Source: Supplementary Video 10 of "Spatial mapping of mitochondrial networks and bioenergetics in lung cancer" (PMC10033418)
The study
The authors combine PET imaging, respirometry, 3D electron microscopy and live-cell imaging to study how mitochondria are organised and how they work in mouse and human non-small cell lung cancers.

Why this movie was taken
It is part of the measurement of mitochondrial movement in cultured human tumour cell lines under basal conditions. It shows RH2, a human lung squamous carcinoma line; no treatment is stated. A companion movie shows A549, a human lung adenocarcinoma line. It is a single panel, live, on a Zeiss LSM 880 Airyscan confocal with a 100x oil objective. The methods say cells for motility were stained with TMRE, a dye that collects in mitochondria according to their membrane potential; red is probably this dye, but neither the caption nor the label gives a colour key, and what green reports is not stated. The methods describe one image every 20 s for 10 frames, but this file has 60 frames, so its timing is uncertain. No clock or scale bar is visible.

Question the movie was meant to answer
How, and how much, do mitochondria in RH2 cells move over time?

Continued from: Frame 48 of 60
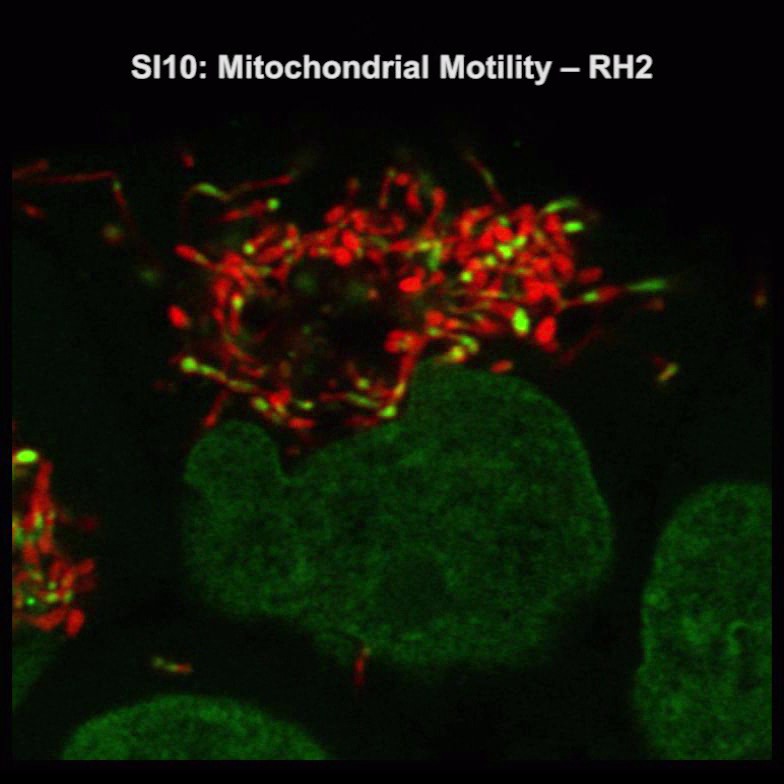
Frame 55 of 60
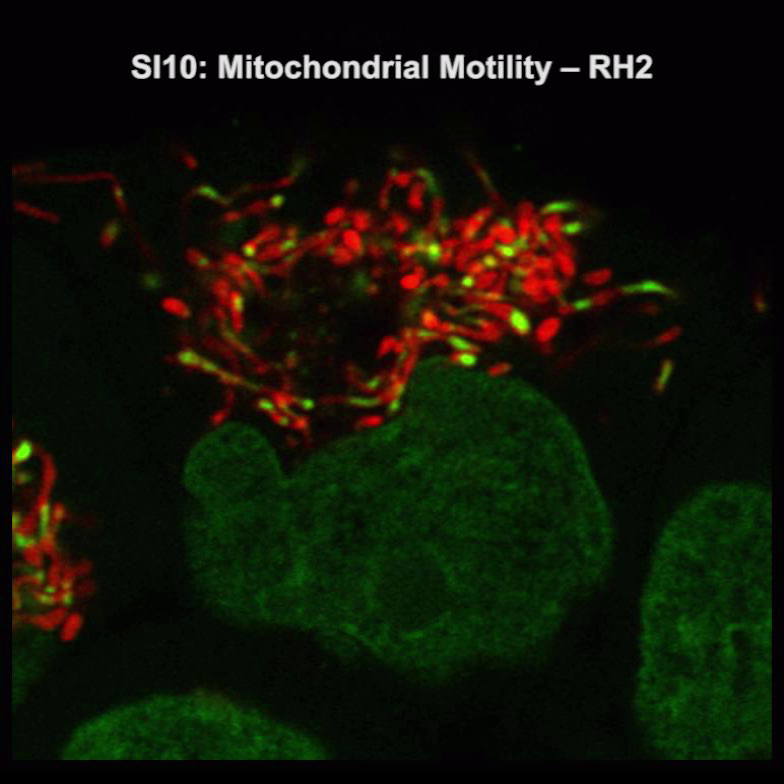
The lone mitochondrion beyond the nucleus makes another directed run, which strengthens the case that it can be transported. It barely moves until about frame 51, then shifts over three steps by about half its length toward the nucleus below, keeping its paired second-signal spots. By frame 55 only a faint smear remains at that nucleus's edge, so it probably slid over or under the nucleus, out of focus. A steady approach before the fade fits motor-driven movement better than a tilt in place. The mitochondrion beneath the central nucleus instead shortens from its nuclear end and is gone by frame 53, probably dipping out of focus.

The hook along the nuclear envelope opens into two separate bodies, so overlap or bending now explains frame 48 better than lasting fusion. The flank that had spread outward makes little further advance. A TMRE-like rod sharpens beside the two-signal peripheral rod, which swings steeper without travelling. The main cluster keeps its layout and its TMRE-like signal, with no sign of general depolarisation.

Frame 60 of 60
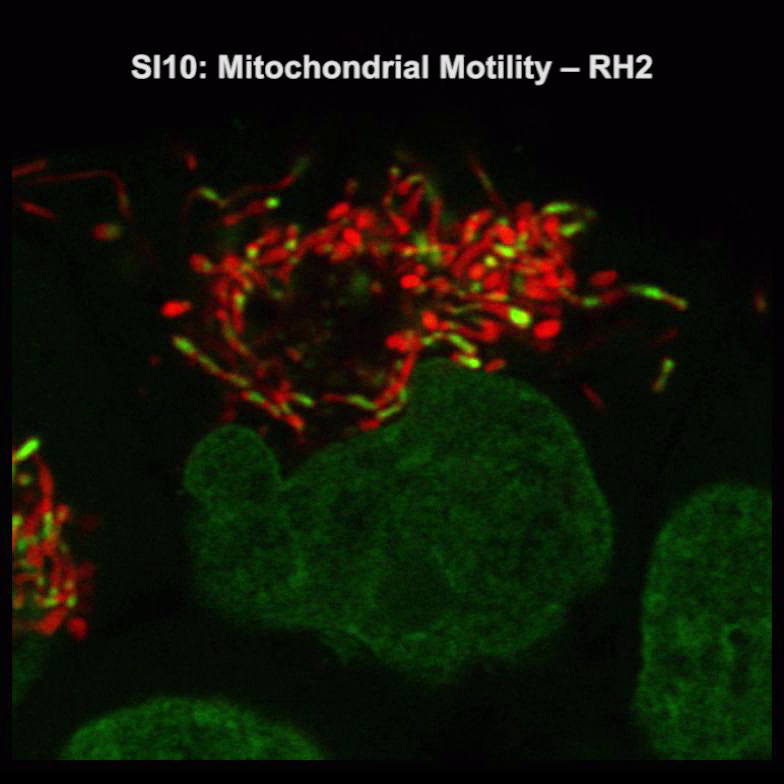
The mitochondria end the movie much as they began, anchored around the clear pocket while their free ends flex and pivot. The outer tubule's end, a blur until frame 58, sharpens at frame 59 and carries both signals. Motor-driven pulling could do this, but the abrupt change and the earlier faint tail fit the tip tilting into focus. The neighbouring two-signal rod swings upright and back without travelling. Near the far peripheral strand, a steep mitochondrion turns flatter and shows more TMRE-like signal, probably by reorientation and not a rise in potential. Near the nuclear cleft, the small two-signal and TMRE-rich bodies line up by frames 57–60 as a strand with alternating segments. Fusion could join them, but so could one bent tubule flattening into the focal plane. A TMRE-like rod near the nuclear shoulder brightens from a faint streak almost in place, so it probably rose into focus.

The lone mitochondrion does not return, so its fate is unknown. Overall, this RH2 cell shows mostly local motion, with a few short runs by one small mitochondrion and a long extension of one peripheral strand; no division or fusion is established. Tethering and crowding probably limit transport, but one focal plane hides vertical movement, and uncertain timing rules out speeds. The second signal remains unidentified.

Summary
RH2 cells keep most of their mitochondria in a dense, one-sided cluster beside the lobed nucleus, ringing a mitochondria-poor pocket that is probably the Golgi and centrosome region. In animal cells generally, kinesin and dynein move mitochondria along microtubules (PMC10011603), while tethers hold them in place and fission and fusion remodel them. Here, anchoring dominates. From frame 1 to 60 the ring and cluster keep their layout while free ends bend, pivot and tilt. On one flank, a tubule shifts outward around frames 43–48. Two peripheral mitochondria do more. A thin kinked strand lengthens from its free end about fourfold between frames 1 and 38, with brief retreats, while its base stays put. The lone mitochondrion beyond the nucleus mostly swings, but runs away from the central nucleus at frames 12–15, back the other way at 34–37, and toward the nucleus below at 51–54, then disappears at that nucleus's edge. Apparent divisions (frames 17–22) and joinings (frames 29–34, 43–48, 57–60) can be explained by overlap or focus. Mean probable TMRE signal falls only about a tenth between frames 3 and 60, so there is no sign of general depolarisation; the abrupt brightness changes after frame 2 and at frame 37 are display scaling.

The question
The movie answers this partly. Most RH2 mitochondria move by local flexing and pivoting, with little net transport: the same ring is recognisable in frames 1, 12, 34, 43 and 60. Longer moves are rare. One lone mitochondrion covers slightly more than its own length at frames 12–15, about one length at 34–37 and half a length at 51–54, in different directions. The free end of the far peripheral strand advances farther than any of these runs. The runs fit intermittent motor-driven transport, and the strand resembles the KIF5B-driven tubulation described in other cells (PMC7478960), but no motor or microtubule is labelled, and refocusing could contribute to both. How much they move in absolute terms remains unmeasured, because scale and timing are uncertain, crowding hides individual organelles, and one focal plane loses those moving vertically. One field cannot represent the whole line or a comparison with A549.

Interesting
First, single tubules, such as the outer one, keep alternating segments rich in the second signal or in probable TMRE throughout the movie. The A549 companion shows the same combination of nuclear signal and discrete mitochondrial spots, so it is not peculiar to this cell. This could mean differing potential or mitochondrial DNA content, or uneven dye uptake. I am confident of the pattern, not its cause. Identifying the second dye, staining each dye alone, labelling mitochondrial DNA and adding FCCP would separate these.

Second, mitochondria crowd one side of the nucleus around the pocket, leaving the opposite side nearly empty in this plane. Dynein-driven gathering at the centrosome could explain this. The asymmetry is clear in the central cell; its mechanism is a guess. Volume imaging with centrosome, Golgi and microtubule labels, plus nocodazole or dynein inhibition, would test it.

Third, small bodies carrying mainly the second signal appear and vanish in the pocket (frames 25–34, 41–46) and near the envelope (frames 11–17, 24–25), and one is seen in a neighbouring cell (around frame 43). They are probably endosomes or lysosomes, with low to moderate confidence; depolarised fragments are possible. LAMP1, Rab and outer-membrane markers in fast volume imaging would decide.

